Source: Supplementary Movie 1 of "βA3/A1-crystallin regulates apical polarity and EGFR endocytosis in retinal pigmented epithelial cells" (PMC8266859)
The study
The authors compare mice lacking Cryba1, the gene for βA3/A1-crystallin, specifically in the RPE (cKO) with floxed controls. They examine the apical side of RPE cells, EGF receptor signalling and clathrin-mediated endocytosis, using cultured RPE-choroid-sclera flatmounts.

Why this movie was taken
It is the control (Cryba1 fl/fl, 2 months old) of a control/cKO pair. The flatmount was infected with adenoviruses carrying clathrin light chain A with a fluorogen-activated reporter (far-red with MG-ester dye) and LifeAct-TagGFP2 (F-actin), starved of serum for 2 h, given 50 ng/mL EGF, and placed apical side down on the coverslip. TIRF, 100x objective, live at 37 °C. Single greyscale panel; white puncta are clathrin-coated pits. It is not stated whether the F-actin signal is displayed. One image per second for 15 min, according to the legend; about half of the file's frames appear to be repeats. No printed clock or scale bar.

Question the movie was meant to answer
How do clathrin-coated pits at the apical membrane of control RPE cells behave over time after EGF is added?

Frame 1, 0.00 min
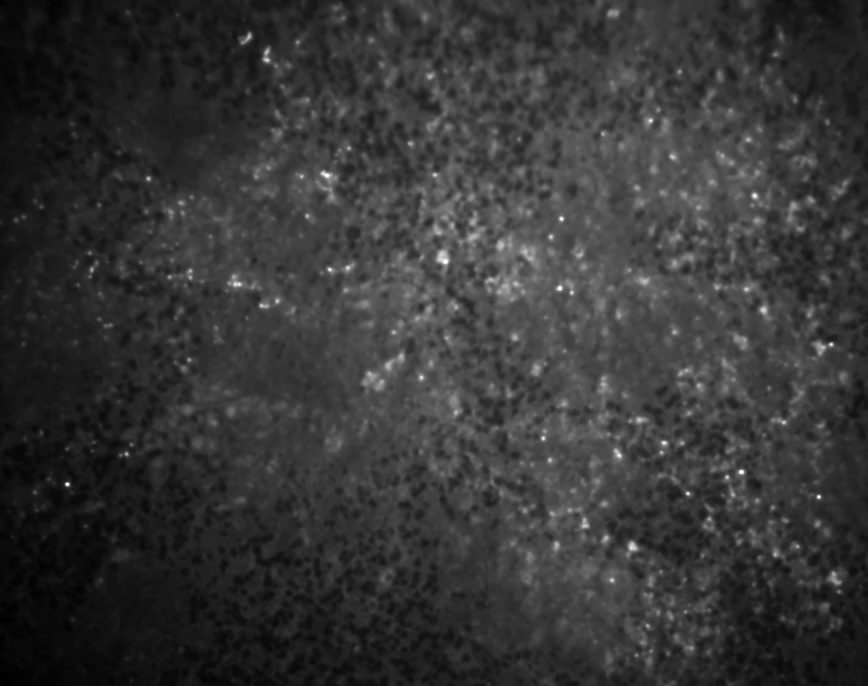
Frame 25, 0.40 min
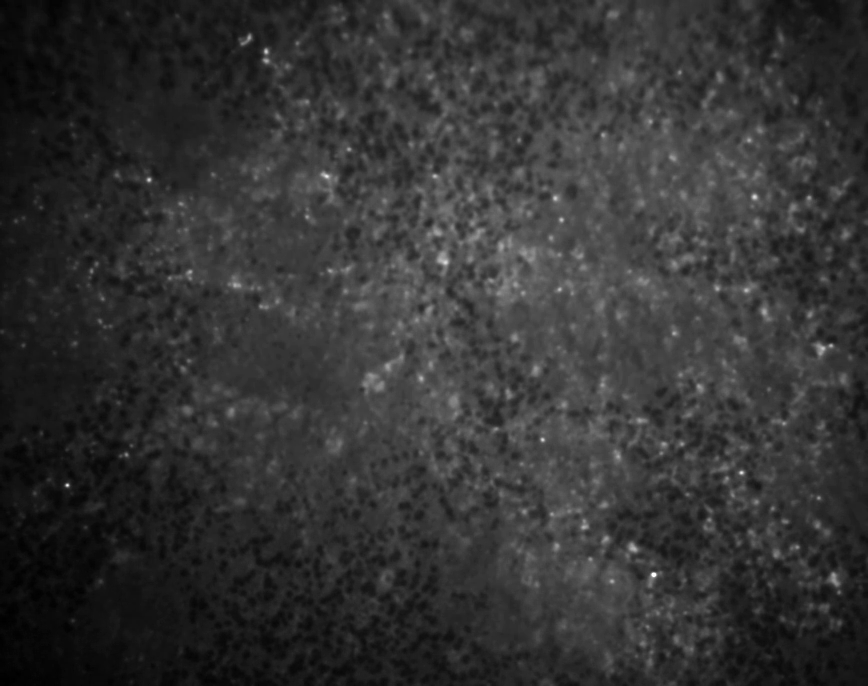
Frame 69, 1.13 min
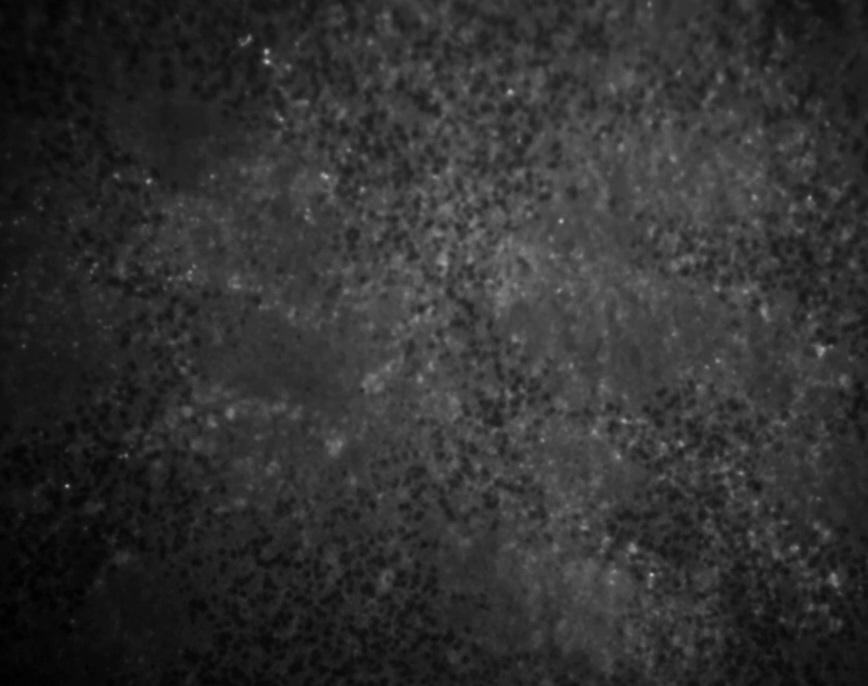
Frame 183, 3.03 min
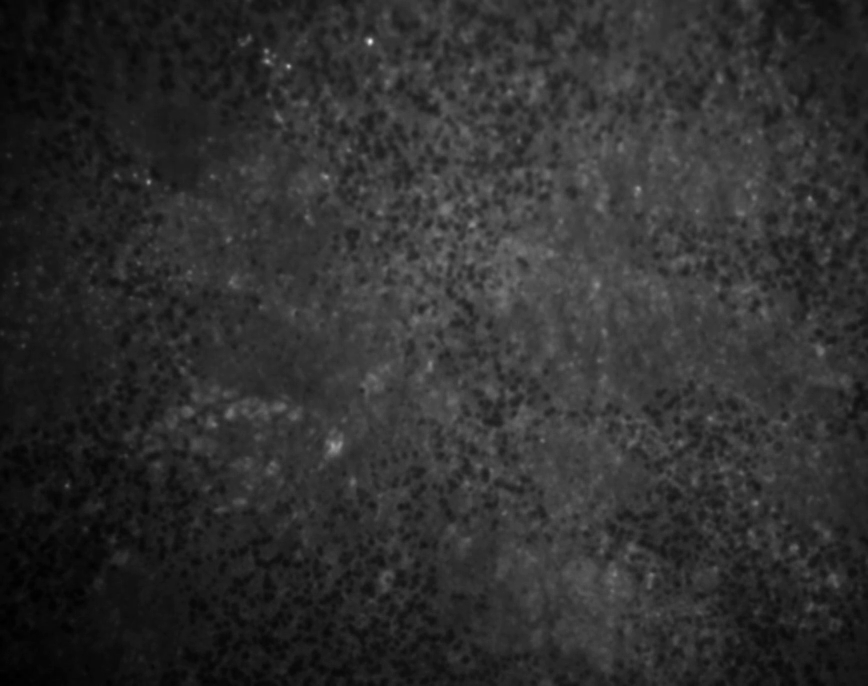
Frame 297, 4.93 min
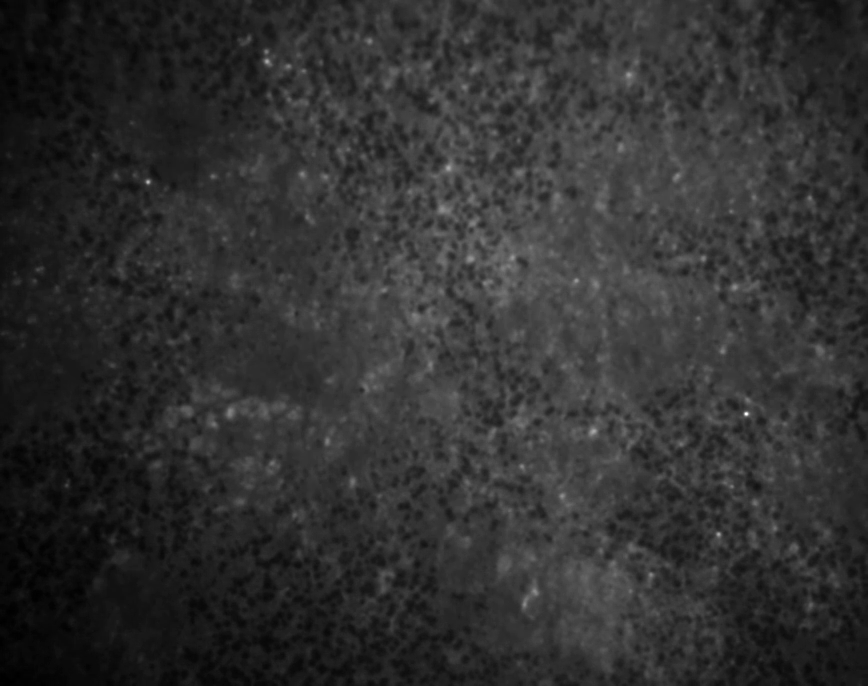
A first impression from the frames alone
Initial clathrin puncta are lost without replacement although the diffuse pool remains. Seen: the first frame is rich in puncta. Typical contrast falls to about half by 1.13 min and under a third by 3.03 min, while overall signal falls only about a tenth by 1.13 min, and few equally bright puncta replace them. Known: pits turning over within a minute or two rebuild from cytosolic clathrin. Inference: if the haze is that pool and is mostly unbleached, replacement coats should be about as bright as the first ones. Bleaching of ordinary, turning-over pits therefore does not explain the loss alone. Either most initial puncta were stable, non-exchanging structures that bleached, or coat initiation dropped sharply after illumination or EGF. The haze may instead be out-of-focus or non-clathrin signal. The companion cKO recording also loses contrast early, so this is probably not specific to the control.

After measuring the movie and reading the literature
Starting clathrin spots fade gradually, probably from bleaching
In the control movie most of the bright clathrin spots present at the start (324 of 351 measurable ones) dim gradually rather than vanishing suddenly, which is most simply explained by light-induced fading, although this could not be tested directly.

Bleaching could not be tested directly: these files have no dark interval, no second laser power and no fixed sample under the same light. What follows is what the pixels show.

The control RPE movie opens full of bright clathrin puncta, and they are lost as the first reader said. Counts above a fixed contrast fall from 396 to 161 by 1.13 min and 90 by 3.03 min, while the image mean falls from 53.8 to 46.8. The tissue stays in focus: melanosome holes away from puncta keep their depth and profile.

A coated pit normally ends abruptly (PMC2731173). I asked how each initial punctum ends. Only 27 of 351 measurable puncta lose 60% of their signal within about 8 s, and 2 of 174 in cKO. The test catches 144-150 of about 150 synthetic abrupt ends even at low contrast, and calls almost no synthetic bleaching abrupt. Most initial puncta in these two movies therefore fade gradually, with a median half-time of 34 s in control and 26 s in cKO.

Replacement exists but is sparse: 48 abrupt arrivals in the first 3 min, about as bright as the initial puncta. Their fate is mixed and partly speaks against a pure bleaching account. Those arriving in the first 4 min have a 17 s half-time, and 22 of 58 end abruptly, as real short-lived pits would. Those arriving at 8-11.4 min look like the initial cohort, with 29 s and 2 of 72 abrupt. A single decay clock for all puncta is not supported.

The reader's reasoning is partly supported. Ordinary turnover does not account for most of the loss, and of the two alternatives gradual fading in place fits better than a collapse of initiation alone. 'Non-exchanging' is untested. Published light chain recovery takes seconds, so bright label in the haze should refill coats; but the haze may be deep signal, or the thin layer's own pool may bleach too. Slow uncoating and non-clathrin particles also remain; the published control omits dye, not the construct.

The paper's control kymograph shows the fade, and the passages read do not discuss it. Durations from spot detection there would include fading below threshold. This does not overturn the genotype difference: some cKO puncta persist or brighten, and the fixed EGF assay and fractionation blot do not depend on it. I file this as a probable imaging artefact. A dark pause or tenfold lower laser power would decide.

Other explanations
1. Ordinary pits turning over plus collapsed initiation (about 10% as the main cause): predicts abrupt ends (PMC2731173). Counted abrupt ends are 27 of 351, so it accounts for a minority of initial puncta; in early arrivals it is a better fit (22 of 58). 2. Slow uncoating or clathrin release, from EGF or light (about 15%): predicts gradual fading too and cannot be separated from bleaching here. The fixed EGF assay (Fig. 5g) shows a fall in control and no significant fall in cKO, while the cKO movie still fades; this weakens EGF as a common cause, but it counts only EGF-loaded pits. 3. Non-clathrin particles or dye aggregates (about 10%, may combine with bleaching): no dye gives no signal, but no control with dye and without the clathrin construct is shown. 4. Focus loss or display rescaling (under 5%): holes away from puncta unchanged.

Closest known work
Nearest opened: PMC2731173 (passages): coated pits about 62 s with abrupt end, plaques about 271 s, imaged for 15 min with 100 ms exposures and stated minimal photobleaching. Same: long-lived and short-lived clathrin structures. Different: cultured cells and no population-wide fade. PMC6279376 (opened, passages): clathrin light chain recovers after bleaching with half-times of 3.8-9 s, so non-exchanging puncta would be unusual. PMC5511353 (opened, passages): background on long-lived flat lattices. PMC5671578 (opened, passages): MG-FAP photostability. PMC8850434, PMC13012621 and PMC5615068: search abstracts only. What is left as new is only a caution about how much of measured durations in this one dataset is fading.

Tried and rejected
Rejected: drift, focus loss, display rescaling. Dark-spot depth over all spots fell 28%, which looked like defocus, but holes away from puncta did not change. Dropped: my first argument that 207 abrupt arrivals against 27 departures shows structures rarely leave. That detector cannot see a departure after a punctum has dimmed, its synthetic pits had contrast 32, brighter than typical, and cKO gave 9 against 13. It is replaced by the per-punctum test in a check. Also dropped: that every cohort shares one decay constant; a check gave 33-64 s and a check shows faster, partly abrupt early arrivals. The match of haze and puncta time constants is not used as proof, since the haze rises again. Allowing gradual change gave 344 gains and 98 losses. Movies 5 and 6 cannot test light dose.

